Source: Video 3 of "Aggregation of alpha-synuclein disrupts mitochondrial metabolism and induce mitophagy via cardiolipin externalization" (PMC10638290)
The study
The authors use a light-induced protein aggregation (LIPA) system, built on a plant photoreceptor (CRYolig2) that can cluster under blue light, to control alpha-synuclein aggregation in cells, and test how mitochondria respond.

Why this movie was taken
It belongs to a live-imaging time series (unstimulated, or 3, 6, 12 or 24 h of blue light) comparing a construct carrying alpha-synuclein with a control lacking it. This file is the control: live HEK cells stably expressing LIPA-Empty (CRYolig2 fused to mCherry, no alpha-synuclein), after 6 h of blue light. Red is the mCherry tag of LIPA-Empty; green is mitochondria-targeted GFP (mitoGFP). Colours are inferred from the tags. Single panel. The methods give one 2 µm stack about every 2 s for 5 min; the printed clock runs from 0 to 237.5 s over 96 frames, about 2.5 s per frame. Scale bar 10 µm.

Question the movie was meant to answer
How is the red LIPA-Empty signal distributed over time, does it come into contact with mitochondria, and how do the mitochondria look and move?

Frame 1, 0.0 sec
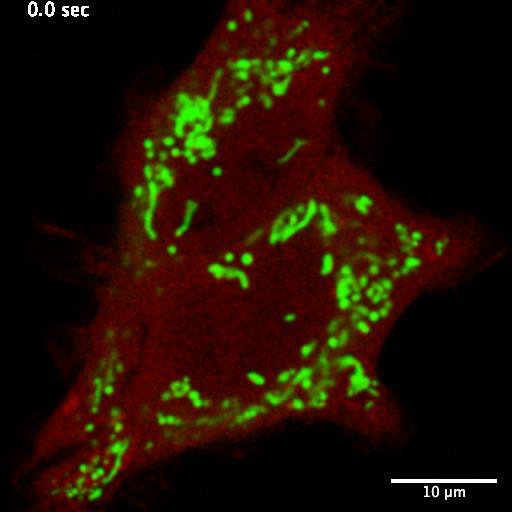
These HEK cells carry CRYolig2, a plant photoreceptor whose molecules self-associate under blue light and come apart again when the light is withdrawn (PMC5482817), fused to mCherry. Without alpha-synuclein as cargo, LIPA-Empty tests whether light and photoreceptor clustering alone can leave persistent aggregates or disturb mitochondria. The mitochondria, marked by matrix-targeted GFP, supply ATP and buffer calcium; normally motors carry them along microtubules while fission and fusion continually remodel them.

After 6 h of blue light, LIPA-Empty is still mostly dispersed: mCherry fills the cytoplasm out to the thin protrusions, is somewhat weaker in the broad central regions that are probably the nuclei of two abutting cells, and forms no large aggregate. It is brighter and slightly grainy in the lower cell's protrusions, so small bodies could be present; one frame cannot separate them from uneven thickness. Either clusters never built up or they had dissolved before imaging. Because the protein is everywhere in the cytosol, it surrounds the mitochondria, but no strong mCherry signal coats them.

The mitochondria crowd around the presumed nuclei and reach into the protrusions as short rods, dots and a few longer tubules, with some ring-like profiles. That is a rather fragmented population, though a thin optical section also cuts tubules into dots. Without an unstimulated cell beside it, I can't attribute this shape to light. Motility must come from later frames.

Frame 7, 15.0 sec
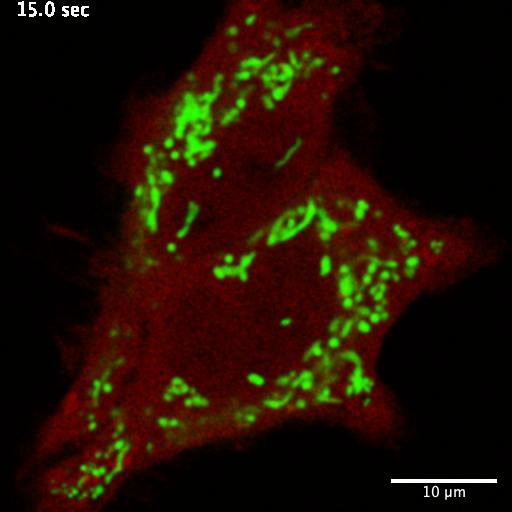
The mitochondria are alive with short-range movement and may be remodelling, while LIPA-Empty stays mostly dispersed. Near the boundary between the two presumed nuclei, a round mitochondrion closes on the bent end of a neighbouring rod, touches it by about 7.5 s, and the pair then makes a Y-shaped body that puts out a thin arm by about 10 s. This could be fusion or just close docking; matrix GFP cannot show whether contents mixed, because both partners already carry it. The arm is probably pulled out by a motor on a microtubule.

Most other mitochondria shift by no more than about 1 µm, with no long-distance runs. Tubules along the lower cell's edge dim, more likely by leaving the focal plane than by losing GFP.

Two small, faint mCherry foci can be followed in the lower cell. One, near the boundary with the upper cell, is clear by about 10 s and lies roughly 0.7 µm from the nearest mitochondrion; the other sits at the inner edge of the upper dense group, touching or very close to a mitochondrion. They are only about 1.4 times brighter than the cytosol around them, and could be small CRYolig2 clusters or lysosomes, since mCherry keeps fluorescing in lysosomes (PMC3931630). GFP excitation is probably blue enough to activate CRYolig2, so the lack of any larger cluster suggests little clustering in this cell.

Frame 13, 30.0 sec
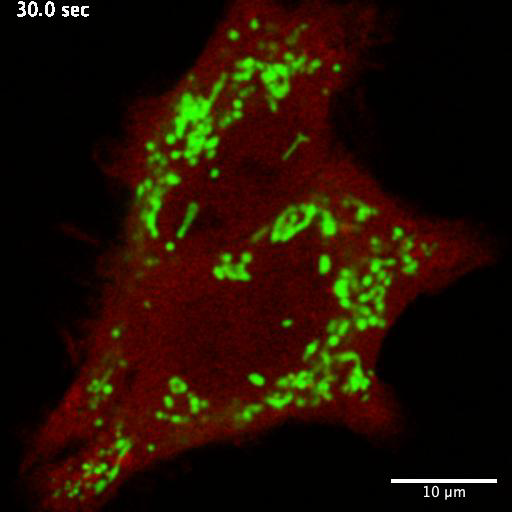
The mitochondria keep changing shape in place. The Y-shaped body near the boundary between the two cells pulls its thin arm back within about 7 s, leaving a round knob still touching the body. The arm was therefore transient, as if a motor's pull was released and membrane tension rounded it up; this neither proves nor rules out fusion.

In the upper cell, a short mitochondrion beside the dense cluster becomes a row of beads by 25 to 30 s. This could be fission or pearling, in which the matrix constricts without dividing, and the beads have not yet moved apart. A thin tubule overlying the presumed nucleus ends the interval with a small fork, but it flickers between forked and single, so stable branching is unproven. Near the lower edge, a small group loosens into separate bodies. Two isolated short rods in the lower cell start to round up: the one beside the upper dense group goes from about 2.1 to 1.7 times as long as wide.

LIPA-Empty remains mostly diffuse. Both faint mCherry foci persist: the one near the cell boundary stays about 1 µm from the nearest mitochondrion, while the one at the edge of the dense group hugs its neighbour. Most of this remodelling happens away from either.

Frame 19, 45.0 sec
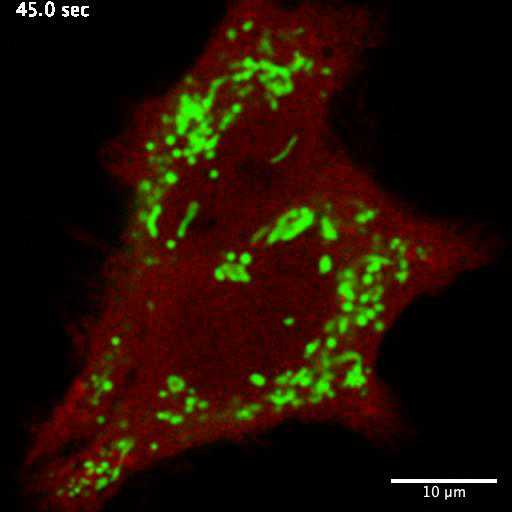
Several of the mitochondria's recent shape changes are proving reversible. In the upper cell, the row of beads beside the dense cluster draws back towards a short rod by 42.5 to 45 s, which favours pearling of one organelle over completed fission, though beads lining up or refusing would look similar. The thin tubule over the presumed nucleus loses its fork by about 40 s and becomes a single curved thread, so it had not formed a stable branch.

Near the boundary between the cells, the formerly Y-shaped body flattens and its two round knobs now stand slightly apart from it. Docking then release fits best for at least one knob, but fission after fusion remains possible. The large ring-like mitochondrion nearby narrows its central opening, perhaps by folding or tilting. In the upper cell, a tubule bends towards the neighbouring cluster and seems to bridge to it; overlap could mimic fusion. The two lower-cell rods go the other way from all this, growing steadily shorter and wider without dividing.

LIPA-Empty remains mostly diffuse. The focus near the cell boundary flickers but does not grow, and the one beside the dense group briefly overlaps its mitochondrion near 32.5 and 40 s, with no visible break there.

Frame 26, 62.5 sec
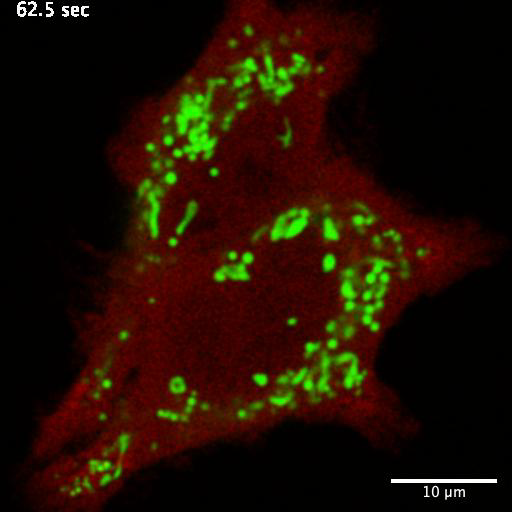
The mitochondria continue to make and break contacts locally, with no long runs. The thin tubule over the upper presumed nucleus stays a single thread until 50 s, then abruptly folds into a shorter, hooked or forked form by 55 s and is more upright at 62.5 s. Its fork has therefore returned, so it probably bends or pulls out a side arm repeatedly, although part of it may leave focus.

In the upper cell, the apparent bridge to the neighbouring cluster opens into a gap, which favours overlap or brief docking over lasting fusion. A rod along that cell's edge lengthens, by end-to-end joining or by tilting into the plane. Near the cell boundary, one round knob touches its former partner again, and the large ring's opening widens, so its narrowing was reversible.

LIPA-Empty stays mostly diffuse. The faint mCherry focus near the cell boundary reaches a clear peak at about 52.5 s, roughly 1.6 times its surroundings, then fades by 60 s. A fade within seconds fits a small body leaving the focal plane or a cluster coming apart. It stays about 1 µm from the nearest mitochondrion, so the remodelling elsewhere needs no contact with it.

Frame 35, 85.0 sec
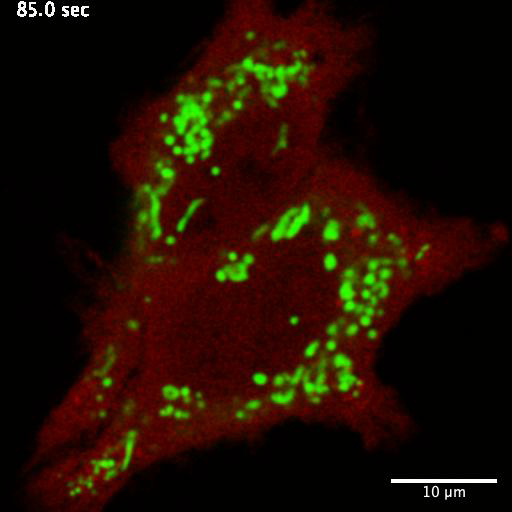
The faint mCherry focus near the boundary with the upper cell comes back. It is barely detectable until about 67.5 s, sharp again by 72.5 s, and with a brief dip at 80 s it persists to 85 s, close to where it had faded. That fits a small body moving out of and into focus better than a newly built CRYolig2 cluster, although the imaging light could drive reassembly; a lysosome is possible, since mCherry keeps fluorescing there (PMC3931630). It lies 0.7 to 1 µm from the nearest mitochondrion, so proximity is not contact. The second focus stays at the inner edge of the dense group. The brighter knob at the tip of that cell's side protrusion is more probably swollen cytoplasm than an aggregate.

The mitochondria keep remodelling locally. An arched tubule in the lower cell's dense group breaks into rounder bodies between 80 and 85 s, by fission, pearling or leaving focus. The thread over the upper presumed nucleus curls into a loop at 72.5 to 75 s, then straightens by 80 s, confirming repeated bending. Near the lower margin, an isolated oval mitochondrion is now almost round, having shortened while it widened.

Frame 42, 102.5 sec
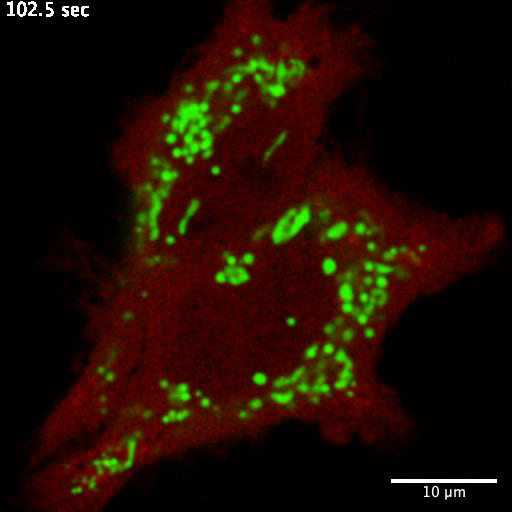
The lower cell's edge now joins the activity: rounded, mCherry-filled bulges swell from its lower margin from about 90 s and persist to 102.5 s. These look like blebs, where cytoplasm pushes out membrane briefly detached from the actin cortex, though ruffles entering focus are possible. The knob on its side protrusion merges into a broader, rounded tip, which supports swollen cytoplasm over an aggregate.

In the same cell, two isolated mitochondria that began as short rods about twice as long as wide are now nearly round. Each shortened while it widened and neither split, so the change is neither fission nor simple tipping on end. Loss of stretching by the cytoskeleton, or an ionic or oxidative stress response, are possible causes that this movie cannot separate.

The mCherry focus near the cell boundary remains small and faint, shifting locally and changing in brightness without steady growth, as expected of a small mobile body, perhaps a lysosome. A neighbouring mitochondrion turns or lengthens towards it, but contact is not evident.

Other mitochondria still remodel reversibly. The thread over the upper presumed nucleus loses its fork by 95 s, and bodies in the lower dense group align into an arc by about 90 s, through close packing or fusion.

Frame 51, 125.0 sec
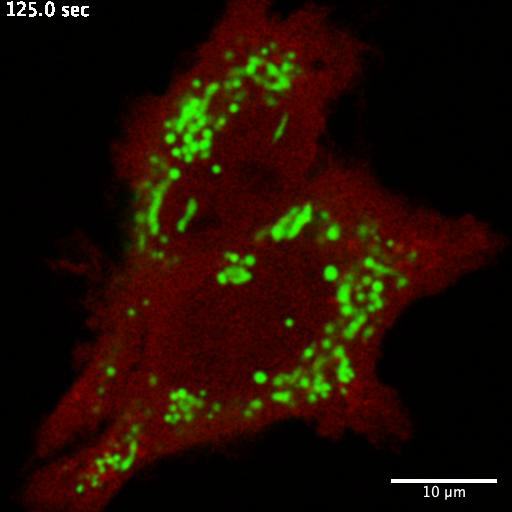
Some mitochondria in both cells line up or lengthen, while others stay round or break into round bodies. Between the lower cell's two dense groups, a row of round bodies still separate at 120 s becomes a short rod by 125 s, and by about 115 s bodies along the inner edge of the upper of those groups form a continuous arc. Fusion or recovery from pearling fits both; tight packing could mimic either. Near the lower margin, a clump and short rod break into a rosette of small round bodies from about 110 s, so division or pearling continues alongside. The two isolated bodies that had rounded up do not become rods again.

LIPA-Empty stays mostly diffuse. The focus near the cell boundary remains faint and does not grow. The second focus, at the inner edge of the upper dense group, overlaps the forming arc from 105 to about 112 s, then lies beside it again. This is its longest overlap so far, but in such a crowded place organelles stacked in depth would look the same. The mitochondria there do not visibly fragment.

The lower cell's rounded bulges become ragged, as expected if blebs retract or ruffles fold.

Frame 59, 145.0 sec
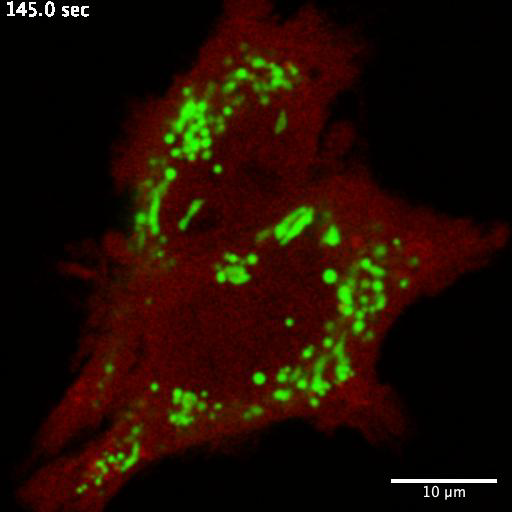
Mitochondrial shape keeps reversing locally, except in the bodies that had already rounded, which stay round. In the lower cell, the short rod between the two dense groups is back to round bodies by 145 s, so it was more probably pearling or brief alignment than lasting fusion, while tubules in the group below lengthen and the rosette near the lower margin partly coalesces into fewer, larger bodies. The thread over the upper presumed nucleus thins, then shortens to a small, broad, dim body, consistent with folding or tilting out of focus. The large ring-like mitochondrion resolves into a narrow closed loop: a folded tubule, a flattened ring or two tubules joined at their ends.

LIPA-Empty remains mostly diffuse. The focus near the cell boundary stays faint. The focus at the inner edge of the upper dense group overlaps its mitochondrion again from about 137.5 to 145 s, and another mCherry speck, seen among the upper cell's uppermost mitochondria by 135 s, abuts one at 142.5 to 145 s. Both are possible contacts, but these mitochondria were already rearranging, so they show no effect.

The plasma membrane is active too: a rounded bulge appears on the upper cell's edge by about 140 s, and the lower cell's side protrusion ends in a knob again, fitting blebs or ruffles.

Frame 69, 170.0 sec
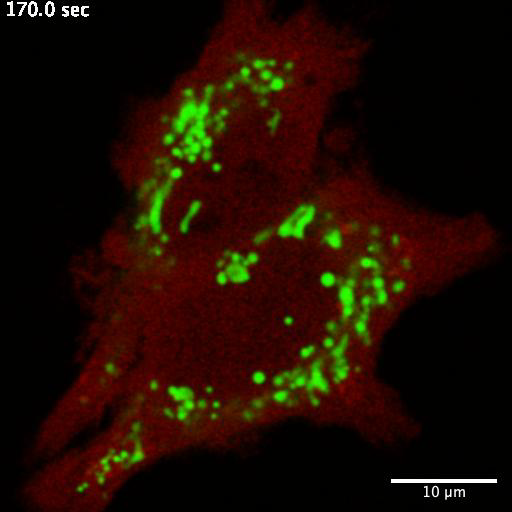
The lower cell's upper dense group of mitochondria reorganises from a ring of mostly round bodies into short chains and rods by about 157.5 s, and keeps this form to 170 s. Recovery from pearling or fusion would explain it, as would bodies lining up along microtubules. The upper cell's uppermost mitochondria go the opposite way, ending as mostly separate round bodies, so neither fusion nor fission prevails across these cells. The large looped mitochondrion shortens and its lower end broadens into two stubs, which suggests a folded or tilting tubule rather than a rigid ring. The dim body over the upper presumed nucleus thins and forks again from about 157.5 s.

LIPA-Empty stays mostly diffuse. The focus near the cell boundary is sharp at 155 to 162.5 s and still visible at 170 s, without growing. The other focus peaks at about 155 s, bordering its inner-edge mitochondrion in the reorganising group. If this is contact, the mitochondrion does not fragment.

The upper cell's bulge shrinks and dims, as a retracting bleb would.

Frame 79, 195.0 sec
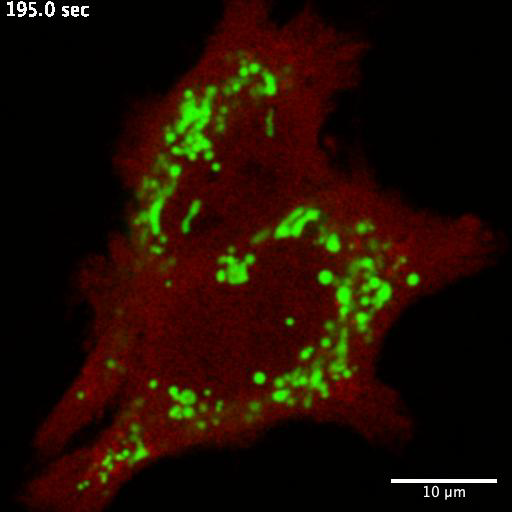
Mitochondria make short hops and most still change shape reversibly, with no lasting trend toward fusion or fission. A round mitochondrion at the outer edge of the lower cell's upper dense group moves about 1.5 µm toward the side protrusion between 170 and 180 s, stretching at 177.5 s, then rounds up and stops. This is probably a brief motor-driven step along a microtubule. The chains and rods in that group return to rounder bodies by 182.5 s, so the earlier elongation did not last.

The upper cell's uppermost mitochondria instead go from dots to a hooked rod from about 175 to 180 s, and the clump near the lower margin separates again into a rosette; pearling, fusion and fission, or close packing could each contribute. The large loop stretches and its stubs disappear, leaving two nearly parallel limbs. The forked thread balls up into a droplet with a small head by 175 s, then straightens by 190 s.

LIPA-Empty stays mostly diffuse. The focus near the cell boundary fades from 172.5 s and is almost gone at 175 to 180 s, flashes back at 182.5 s, dims again and is faint by 195 s. The other focus stays in place beside its mitochondrion. The upper cell's bulge nearly vanishes, supporting bleb retraction.

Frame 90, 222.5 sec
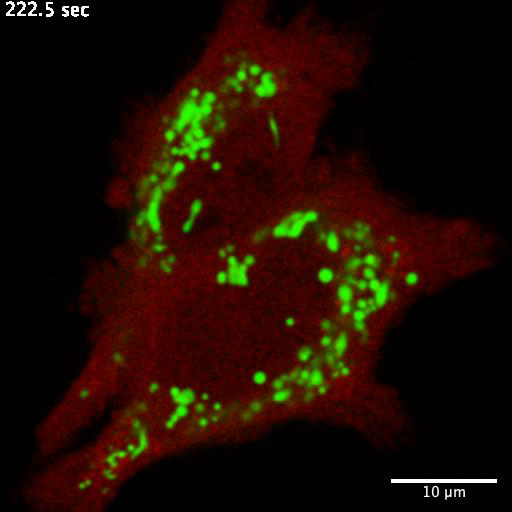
Mitochondria keep reshaping locally, and the two cells' margins stay active. In the upper cell, the hooked rod at the top rounds into a compact clump by about 212 s, so its elongation was temporary. The thread over the presumed nucleus lengthens and tilts from about 207.5 s. Near the lower margin, the rosette gathers into a clump with a rod-like arm by 222.5 s, and nearby dots in the protrusion join into a curved tubule. Fusion, recovery from pearling or alignment could explain both. The lower cell's upper dense group is meanwhile mostly round bodies, and the loop's two limbs draw closer together, which suits a flexible, folding tubule.

LIPA-Empty remains mostly diffuse. The focus near the cell boundary is clear at about 200 s, overlaps a faint mitochondrion at roughly 205 to 210 s, and is sharp and separate again at 222.5 s. This is its only likely contact, and since that mitochondrion is dim and out of focus, the two may lie at different depths. The focus does not grow.

A rounded, mCherry-filled bulge swells from the upper cell's outer edge between about 200 and 205 s and persists, probably a new bleb. Where the cells meet, the upper cell's margin draws inward while its neighbour's ruffled edge advances.

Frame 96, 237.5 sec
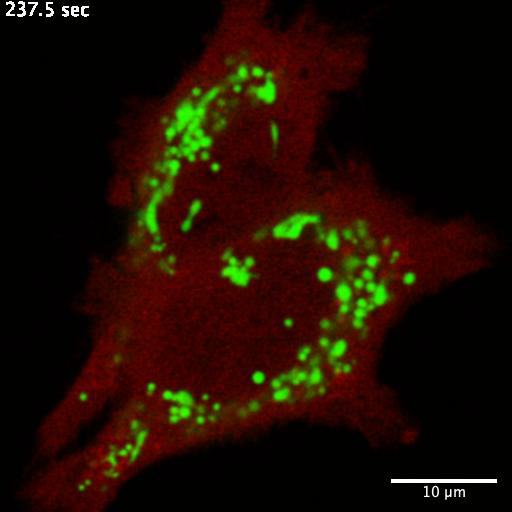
Mitochondria keep bending and reshaping in place to the end. In the upper cell, a tubule along the dense cluster extends toward the uppermost group from about 230 s, by elongation, fusion or tilting into focus. The thread over the presumed nucleus bows, then straightens. Near the cell boundary, a knobbed mitochondrial clump puts out a thin arm at 235 s that is shorter at 237.5 s, probably another brief motor-driven pull. The large loop's opening narrows further, while the rod-like arm near the lower margin breaks back into rounder bodies.

A small mCherry-filled knob appears at the tip of the lower cell's lower-right protrusion by the end, more like a bleb than an aggregate.

Over nearly 4 min, LIPA-Empty stays mostly diffuse. Its two trackable foci are present almost throughout, stay faint and do not grow; one mostly stands off from mitochondria, while the other keeps close to a mitochondrion in a crowded group that does not break up. Mitochondria remain mobile but rather fragmented, with no net drift. Against that reversible background, isolated lower-cell rods have become spheres and stayed so; whether prior light shaped them needs the unstimulated control.

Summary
CRYolig2 self-associates under blue light. Fused to mCherry without alpha-synuclein, it tests whether light and photoreceptor clustering alone leave aggregates or disturb mitochondria. LIPA-Empty stays mostly diffuse from 0 to 237.5 s. Two faint foci in the lower cell can be followed from the first seconds to the end. One, near the cell boundary, fades at 60 to 70 s and 172.5 to 180 s and returns; the other sits at the edge of a dense mitochondrial group. Neither grows.

Mitochondria move mainly by short shifts, bending and brief contacts, most of them reversible. A beaded mitochondrion partly recovers by 45 s, and the thread over the upper presumed nucleus forks, folds and straightens repeatedly. One mitochondrion hops about 1.5 µm between 170 and 180 s.

One change does not reverse. Lower-cell rods become spheres: one beside the dense group goes from about 2.0 by 0.9 µm to 1.3 by 1.3 µm, an oval near the lower margin from 1.7 by 0.85 to 1.1 by 1.1 µm, both nearly round by about 105 s and round to the end. They widen as they shorten and do not split, so this is rounding rather than fission or tipping on end. Nearly round profiles rise from about 29% to 44% in the lower cell, with no clear trend in the upper. Blebs or ruffles also appear at the margins from about 85 to 90 s.

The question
The movie answers this partly. LIPA-Empty is clearly diffuse, so it surrounds mitochondria without coating them. The boundary focus usually lies about 1 µm from the nearest mitochondrion and probably overlaps a dim one only at 205 to 210 s. The dense-group focus stays within about 0.5 µm of one and overlaps it at 105 to 112.5 s and 137.5 to 147.5 s, but in so crowded a place chance or stacking in depth would give as much. No fragmentation follows.

Mitochondria are mobile over short distances, rather fragmented, and round up in the lower cell. In the paper's unstimulated and 3 h LIPA-Empty movies, mitochondria are longer (only about 10% nearly round at the start) and their mean elongation does not fall during imaging, so the imaging does not always cause rounding. With one or a few cells per movie, this cannot show that the 6 h of light did. In the 6 h alpha-synuclein movie the mCherry signal is far more clumped, so the faint foci here are not comparable aggregates.

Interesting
1. Lower-cell mitochondria round up during imaging (0 versus 105 and 237.5 s). I am confident of the rounding, but not of its cause. Light used for imaging can itself alter mitochondrial shape (in fibroblasts, a phototoxic pearl-necklace form; PMC11853634), and prior light might sensitise a cell; loss of cytoskeletal tension or mild swelling are alternatives. Vary the light dose, measure membrane potential with TMRM, and inhibit Drp1, which should not prevent rounding without division.

2. A small, round, mCherry-free body persists in the upper cell near its uppermost mitochondria (45, 102.5, 170 and 237.5 s), shifting by about 3 µm. It may be a vacuole, macropinosome or lipid droplet. I am fairly sure it is one object, but unsure of its identity. Label with dextran, LAMP1 and a neutral-lipid dye.

3. Two faint mCherry foci persist despite the lack of alpha-synuclein. They could be lysosomes, where mCherry keeps fluorescing (PMC3931630), or small CRYolig2 clusters. In other work CRY2olig clusters readily in both nucleus and cytoplasm within a pulse of blue light (PMC5482817), whereas here no cluster builds up during imaging that probably includes blue light. That favours lysosomes, with low confidence. Add LysoTracker, image mCherry without blue excitation, and use a non-clustering CRYolig2 mutant.

